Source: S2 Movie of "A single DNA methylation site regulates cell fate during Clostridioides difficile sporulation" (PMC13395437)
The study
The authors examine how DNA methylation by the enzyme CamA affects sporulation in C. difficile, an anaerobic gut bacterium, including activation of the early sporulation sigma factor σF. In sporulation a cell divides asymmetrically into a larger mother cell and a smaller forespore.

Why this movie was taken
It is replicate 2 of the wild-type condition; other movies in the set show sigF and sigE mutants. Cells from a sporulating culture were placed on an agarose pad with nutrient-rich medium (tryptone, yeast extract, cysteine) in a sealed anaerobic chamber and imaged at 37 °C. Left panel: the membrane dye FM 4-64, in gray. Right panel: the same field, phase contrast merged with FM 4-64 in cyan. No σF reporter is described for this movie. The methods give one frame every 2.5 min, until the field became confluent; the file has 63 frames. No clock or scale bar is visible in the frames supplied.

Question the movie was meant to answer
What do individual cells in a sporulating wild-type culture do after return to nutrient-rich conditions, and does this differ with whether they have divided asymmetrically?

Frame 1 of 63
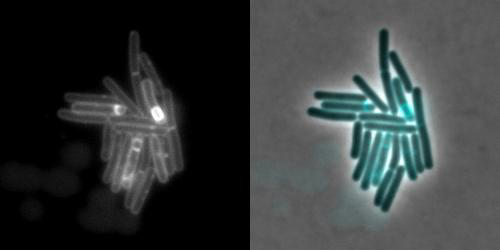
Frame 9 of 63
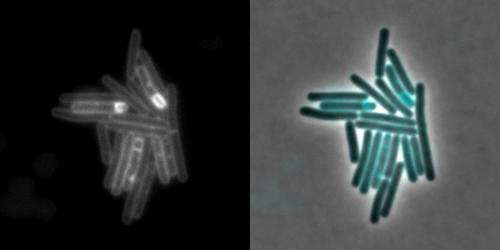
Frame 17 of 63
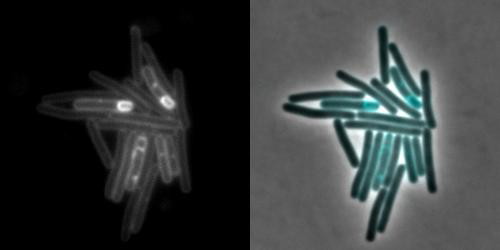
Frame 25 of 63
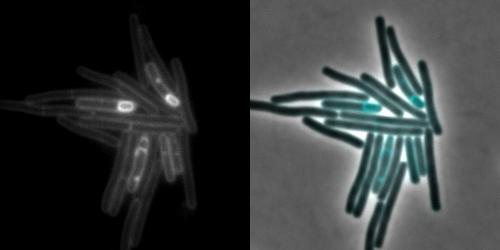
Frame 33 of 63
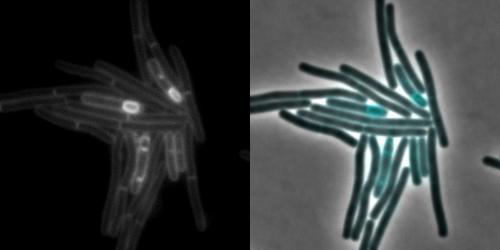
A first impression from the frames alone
Forespore development runs to refractility in rich medium without the mother cell resuming growth. The frames show the left-hand cell going from a curved, open FM 4-64 cap to a closed ring and then to a phase-bright oval. The upper-right forespore also becomes phase-bright. Neither cell divides, and both keep nearly constant length while touching neighbours elongate and divide. Forward progress from an open engulfment stage is stronger evidence of commitment than absence of growth. It places commitment, in this cell, at or before early engulfment. Because neighbours in contact with these cells grow, a local lack of nutrients is unlikely. Only two cells are informative, and the movie does not show whether septation, sigma F activation or engulfment is the deciding step.

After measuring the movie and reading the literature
Half-made spores keep maturing despite fresh food
After return to rich medium, 8 of 14 C. difficile cells already building a spore were seen to turn it bright and none was seen to grow again, but 4 of the 14 neither grew nor visibly finished their spore while filmed.

What cannot be tested here comes first: these membrane movies carry no sigma F or sigma E reporter, and no movie measures spore viability, so mechanism in the highlighted cell is inferred.

When food returns, a bacterium that has begun a spore may regrow or finish. The first reader saw two wild-type C. difficile cells finish. The pixels confirm this. The left cell starts with a membrane cap open toward the pole, which becomes a ring by about frames 15-19, or 35-45 minutes (profile). Its forespore darkens, then brightens, from 5 at frame 41 to 132 at frame 63. The upper-right forespore, already enclosed, brightens earlier. The left cell gains 17% in length while its forespore enlarges; a touching neighbour gains 83% in 24 frames. Bleaching, saturation and repeated frames do not explain it, though the two panels drift apart and phase must be read in the merged one.

Across S1, S2, S7 and S8 I could follow 14 sporangia. None was seen to regrow. Eight clearly brightened, one was beginning to, one was unresolved, and four stalled. Of three open-cap cells in S1 and S2, two closed; the third, an isolated S1 cell with septal membrane at both poles, did not. In S8, two of three cells with sigma F confined to the forespore stayed dark through 96 frames while their sibling reached 171. Two short rods with no visible polar septum also failed to grow.

So the observation holds, but its interpretation narrows: starting at the cap stage is compatible with progress and does not guarantee it, and absence of growth is not proof of completion. The mutants locate the decision better than this cell can. sigF cells regrow; the authors report that sigE cells do not, and in S5 I saw none of three clear central sporangia grow (by eye). That favours sigma F over engulfment, but my automatic mutant control failed and is not used.

The main claim is the source paper's. S12 Fig is built from this movie, marks this cell, and is titled as irreversible commitment to completing sporulation; Fig 6 shows the reporter version. Stages and abortive disporic mutants were described in fixed cells. What the passages and figures I read do not discuss is that two of four arrowed wild-type cells in S12, and two of three reporter cells in S8, do not visibly finish. Four cells in movies of 2.6 to 4 hours cannot separate true uncoupling from slowness or damage. I score this as sound, already published, with a small residual question.

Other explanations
1. Local nutrient lack, 3%: touching neighbours nearly double. The isolated S1 cell, with open agar around it, still gains only ~16-18% (59.5 px f1, 69.2 f45, 70.3 f49; it touches the crop edge from f45).
2. Damaged mother cell with passive forespore change, ~3% for the progressing cells, ~25% for the stalled ones: ordered cap-to-ring-to-bright change argues against it; two non-septate non-growing rods in the same field argue for some damaged cells.
3. Focus or bleaching artefact, 1%: the distal peak appears while overall FM is fading and stays for >40 frames.
4. Engulfment as the deciding step, 10%: the source reports that sigE sporangia do not resume growth. In S5, zooms of the central group show 0 of 3 clear polar-septate sporangia growing; the long growing compartments above appear to be sisters across medial septa (by eye, lineage not tracked). An earlier view that left this open is narrowed by that, but not settled.
5. Stalled cells, guesses: abortive or sigma E-low 40%, slow cells 25%, damaged 25%, other 10%.

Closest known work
Nearest: PMC13395437 (opened in passages, plus S12 Fig and Fig 6): same movie and same main conclusion. Left over: cap-to-ring timing, and the count of cells that neither regrow nor visibly finish.
PMC3789829 (passages opened): fixed C. difficile stages from septum to phase-bright, and abortive disporic sigF/sigE mutants; no nutrient return, no tracking.
PMC4982068 (passages opened): spoIIQ/spoIIIAH mutants with impaired engulfment, bulges and inverted septa; a possible parallel to stalled cells, cause not tested here.
PMC12140426 (passages opened): C. difficile anaerobic time-lapse; the passages read do not address commitment.
B. subtilis commitment (source refs 22, 43) is known here only through the source text; the originals were not found or opened.

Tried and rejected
First left-cell track jumped to the third cell, redone. Phase at left-panel coordinates gave false brightness because the panels drift. An automatic bright-oval detector fired on bright gaps between cells in WT and mutant movies alike, so it could not serve as the mutant negative control; that control is by eye only. First S7 track sat on a neighbour; the redone track is trusted for frames 13-56 only. S8 horizontal track falls to 89 at f96, off the forespore; used to f89. Isolated S1 length after f53 merges with incoming cells.

